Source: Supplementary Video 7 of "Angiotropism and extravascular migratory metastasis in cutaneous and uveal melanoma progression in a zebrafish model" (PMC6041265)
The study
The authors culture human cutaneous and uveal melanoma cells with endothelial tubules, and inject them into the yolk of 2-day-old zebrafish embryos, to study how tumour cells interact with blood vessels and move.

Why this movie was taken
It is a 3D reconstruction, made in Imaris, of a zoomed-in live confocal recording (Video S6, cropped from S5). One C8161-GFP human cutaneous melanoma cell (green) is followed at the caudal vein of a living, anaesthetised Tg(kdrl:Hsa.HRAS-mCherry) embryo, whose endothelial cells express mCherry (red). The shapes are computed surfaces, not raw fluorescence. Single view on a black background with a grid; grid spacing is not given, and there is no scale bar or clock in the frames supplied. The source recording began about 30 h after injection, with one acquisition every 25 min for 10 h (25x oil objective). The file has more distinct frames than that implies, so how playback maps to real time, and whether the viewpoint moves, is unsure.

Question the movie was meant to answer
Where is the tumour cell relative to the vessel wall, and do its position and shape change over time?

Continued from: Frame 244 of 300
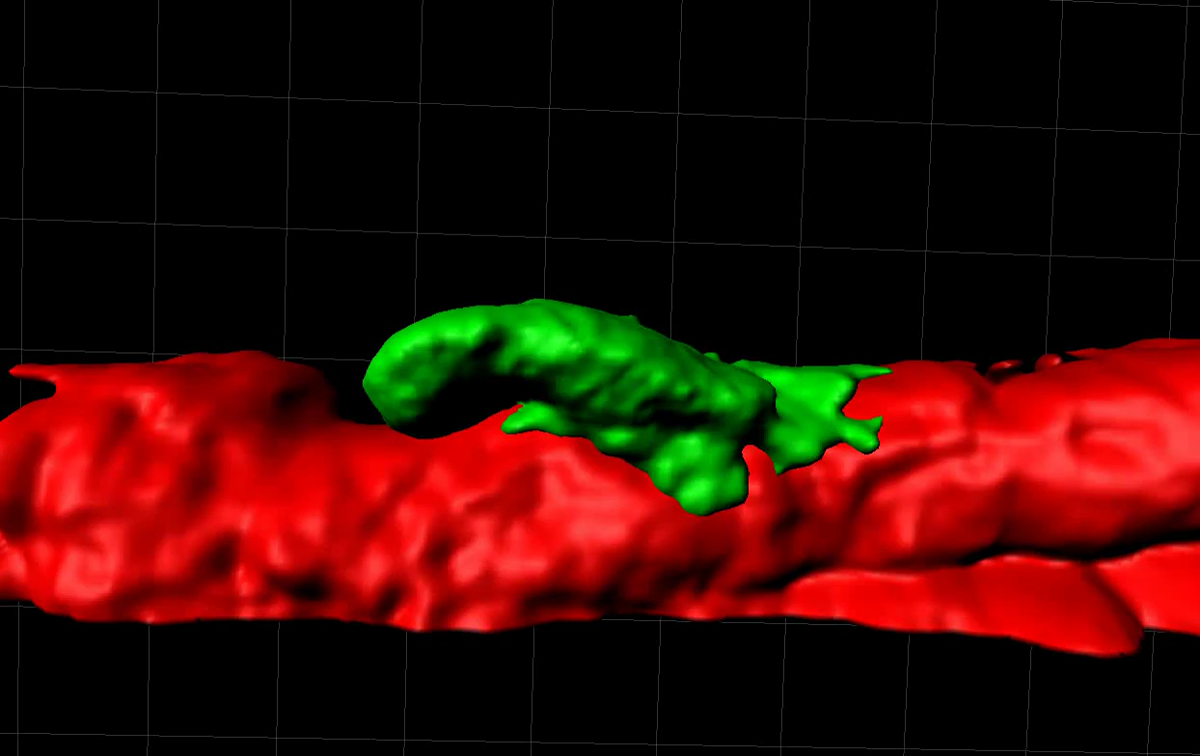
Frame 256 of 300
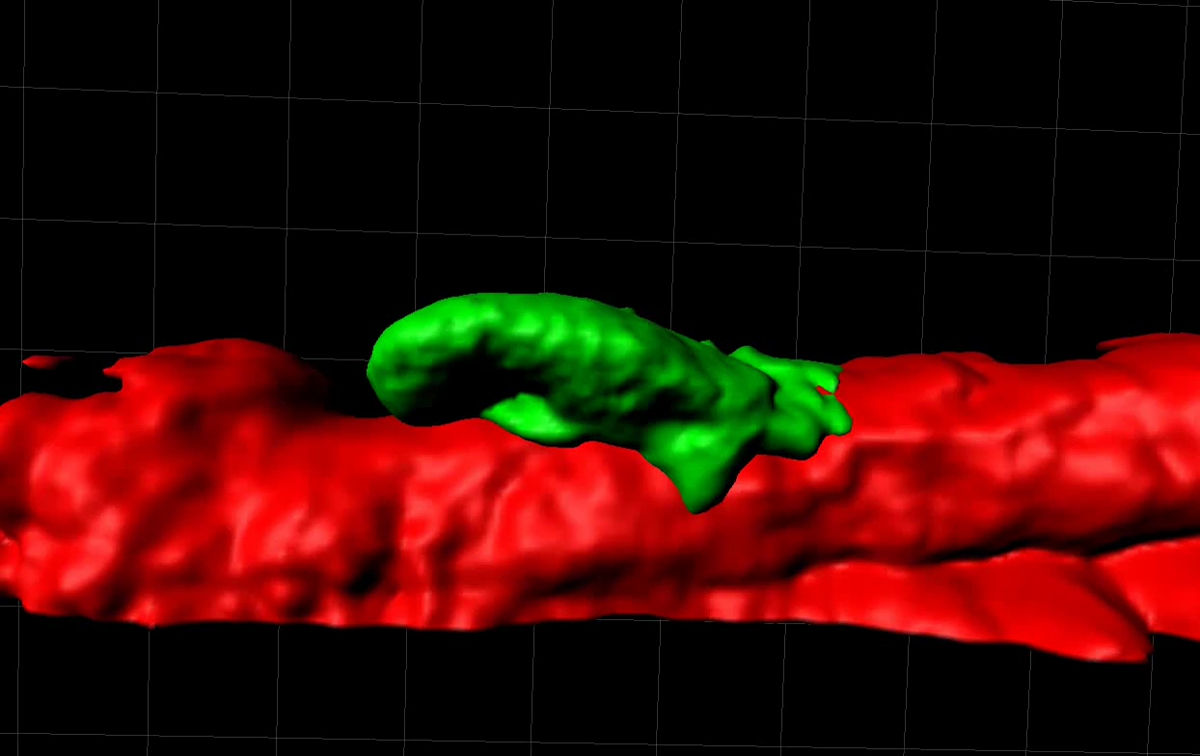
The melanoma cell draws in the sheet it had spread at its notched end, so that advance was short-lived. Both prongs pull back toward the body, the upper one farther, and a small window remains between them. The nearby branch shifts slightly the opposite way and the rounded end barely moves, so drift does not explain the shortening. Local loss of adhesion with actomyosin contraction is likely, although the raised endothelial edge beside the sheet could hide part of it.

The lobed pad narrows to a single pointed foot whose tip keeps its place on the vessel side, as expected if one firm attachment holds while weaker edges retract. Under the arch, the low ledge broadens as the wall bulge flattens, so it may be spreading or simply be better exposed.

The strip of bare endothelium between pad and sheet is covered again, as the base of the foot now runs on into the sheet. The cell is still reshaping on the wall without net crawling, again in one step, then a hold.

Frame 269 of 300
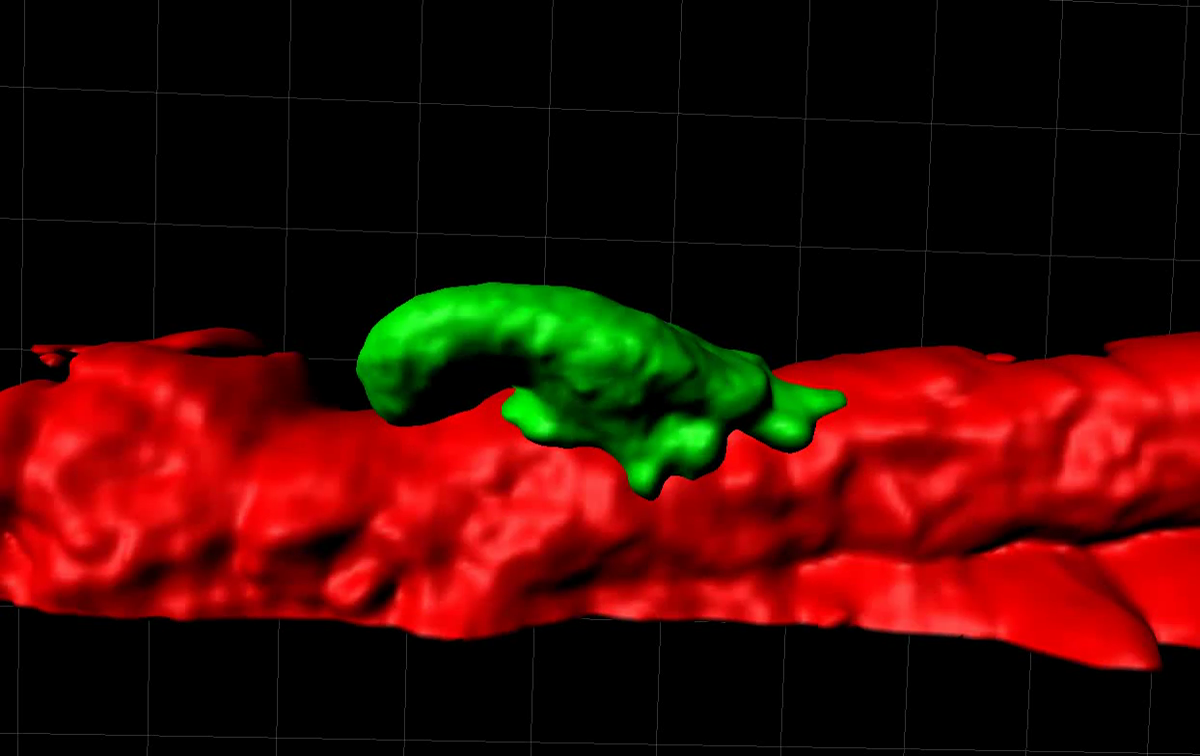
The melanoma cell is replacing its single pointed foot with a lobed pad on the vein wall, so that foot was not the firm anchor I suggested. Its tip is gone, and a small knob now reaches down nearer the arch, beside a blunt lobe. The branch tip shifts slightly the opposite way, so drift does not explain the change. Adhesion has probably been lost at one site and re-formed by actin-driven protrusion at another.

At the notched end, the two prongs give way to one pointed process on a blunt foot, and the window closes. In the source fluorescence most of the bright arm there is withdrawn, leaving only a faint, thin tip, so this end is retracting more than the outline suggests. A strip of bare wall opens again between pad and foot and narrows the visible link to the body.

The wall bulge under the arch rises again, partly covering the ledge. The rounded end shifts no farther than the surrounding tissue drifts, so the cell is not stretching and has not crawled; again there is one step, then a hold.

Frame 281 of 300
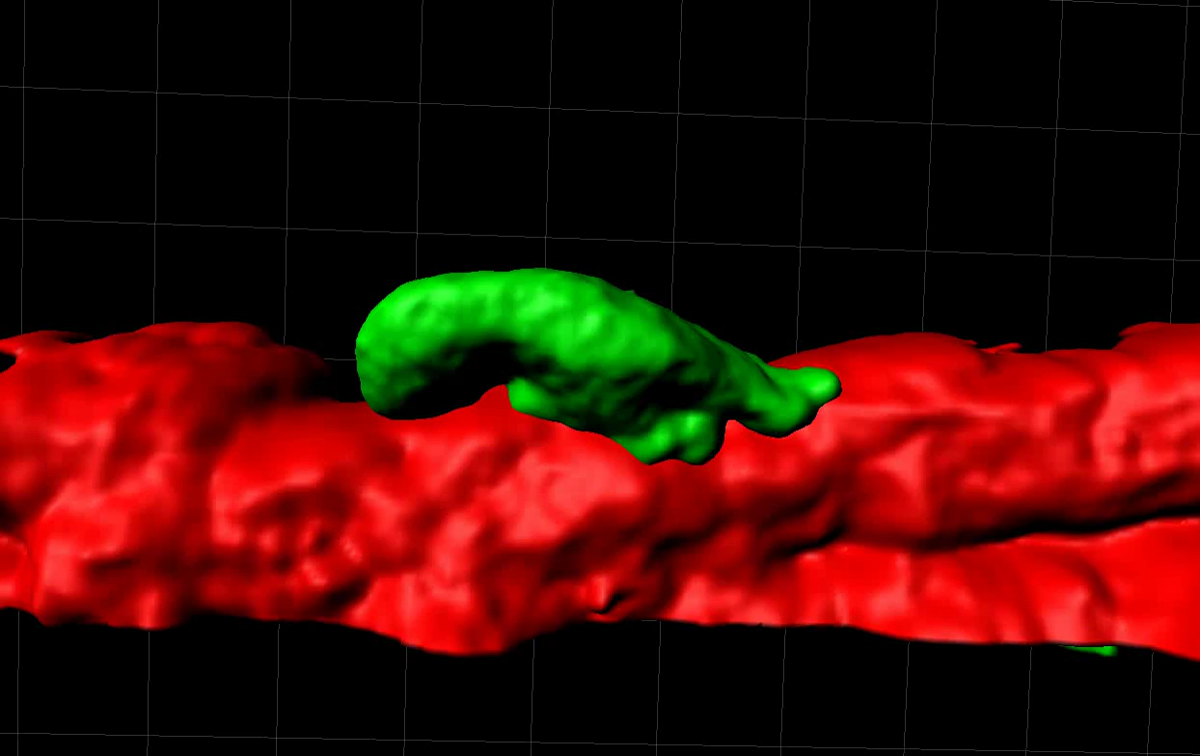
The melanoma cell draws in most of its lobed pad and keeps a smoother outline, still held on the vein wall. The knob reaching down the vessel side is gone, leaving a short, blunt pad, and the source GFP reaches less far over the vein too. Cortical contraction probably returns lost protrusions to the body. The crest of the arch rises, but the wall beneath moves outward with it and the body in the source fluorescence is hardly thicker than one acquisition earlier, so most of the rise is probably the vein carrying the cell.

At the notched end, the pointed process becomes a rounded tip on a thicker link to the body, and the strip of bare wall beside it is shallower. Both ends nearly hold their places, giving no evidence of crawling.

The nearby branch's projecting tip disappears, and a GFP-positive fragment shows there on the plexus side. It is probably the edge of the neighbouring tumour cell again, earlier hidden by endothelium. One step, then a hold, again suggests one acquisition.

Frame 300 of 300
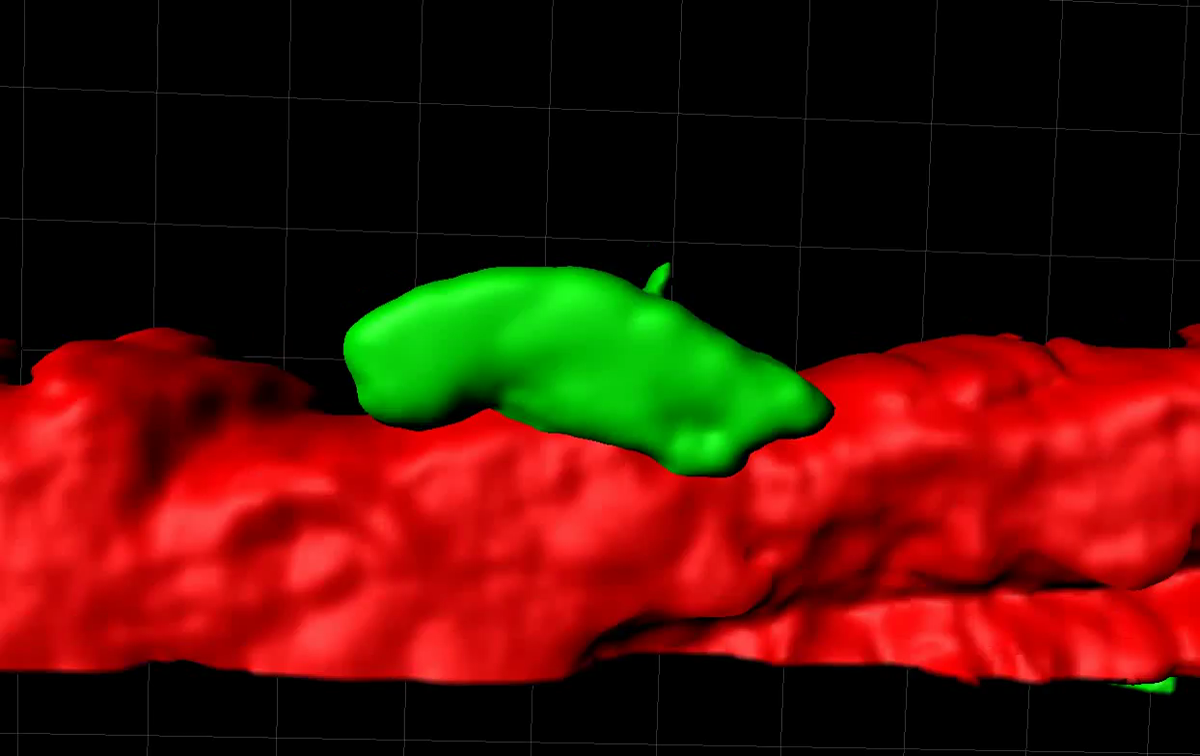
The melanoma cell ends the recording still on the outer face of the vein, with its two ends close to where they were. A thin spike now stands out from its crest, away from the wall, so protrusion is not confined to the endothelial side. The spike is not new: the source GFP shows a faint stub there about three hours earlier, which lengthens slowly until the surface includes it. It is probably an actin-based filopodium-like process, or a fibre still tethered to surrounding tissue.

In the second step, shown for a single frame, the hollow under the arch partly fills, the pad and tapered process merge into one base with a blunt foot and a pointed tip, and the spike looks shorter and thicker. Cell and endothelium both swell and lose fine relief at once, so blurred signal or surface smoothing is the likelier cause. In the source recording, which ends one acquisition earlier, the body is no thicker than before and its fine feet are still there.

The GFP-positive fragment on the plexus side moves with the vessel edge and is probably the border of the neighbouring tumour cell. Across the movie, the cell repeatedly reshapes and changes contacts, but neither net crawling nor wall crossing is demonstrated.

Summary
The caudal vein is a living tube of joined endothelial cells, and one melanoma cell stays on its outer (abluminal) face throughout, on the ventral side of the fish. The movie steps through 25 surfaces, so times assume one 25-minute acquisition per step.

At first the cell curves over a wall bulge and lies against the wall along its body, with lobes spread over the side of the vein at one end. By frame 75 (about 2.1 h) the lobed end has gathered into a broad foot. From about frame 99 (2.9 h) that end and the underside repeatedly form and lose feet, with several present at frame 172 (5.4 h) and splayed feet and a long arm at frame 232 (7.5 h), when the cell is about a sixth longer than at the start. The arm and most feet are then drawn in. At frame 300 (10 h) the cell looks thicker and smoother, with a spike on its crest, but that last surface is smoothed and lasts one frame.

Actin-driven protrusion, adhesion turnover and actomyosin contraction probably drive these changes, but none is labelled. Intersegmental vessels in the source recording drift about half a cell length, as far as the cell's rounded end, so its displacement is mainly movement of the fish, with slight stretching of the tail.

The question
The movie answers the question largely. The cell body lies against the outside of the vein in frames 1, 75, 172, 232 and 300; in the source fluorescence, through about 9.6 h, the mCherry wall follows its inner border and no wall crossing is seen. Fine processes overlap the vein's side, as expected for a cell cuffing it, but a flattened view cannot exclude that some enter the wall.

Shape change is clear: compare the single foot at frame 75, multiple feet at 172 and 232, and the shortened cell at 281. Position in the field changes too, but against the intersegmental vessels the rounded end leads by at most about 7% of a cell length and is level again near 9.6 h. Net crawling is therefore not demonstrated.

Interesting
1. Remodelling concentrates at one end and the underside, while the opposite end stays mostly blunt. The cell may be polarised without travelling, perhaps because no front stabilises. Confidence is moderate, since the underside is partly hidden. Imaging Lifeact and a myosin reporter every minute, with drift corrected to endothelial nuclei, would test this.

2. Feet sit in dips of the endothelial edge (frames 172 and 232). They are real processes, since the source GFP spreads over the vein at the same acquisitions: overlap falls early, then grows about threefold from about 4.6 h to 7.5 h and falls again. Whether they indent the wall, enter it or only lie on it is open. Raw optical sections, laminin staining and integrin inhibition would separate these.

3. A spike points away from the vein (frames 288 and 300), although most processes touch it. It grows from a faint stub over about three hours, slow for a typical filopodium, so it could be a stable protrusion or a tether to a fibre or unlabelled cell. I am fairly sure it is real but unsure of its nature. Membrane and actin markers, with collagen or macrophage imaging, would help.

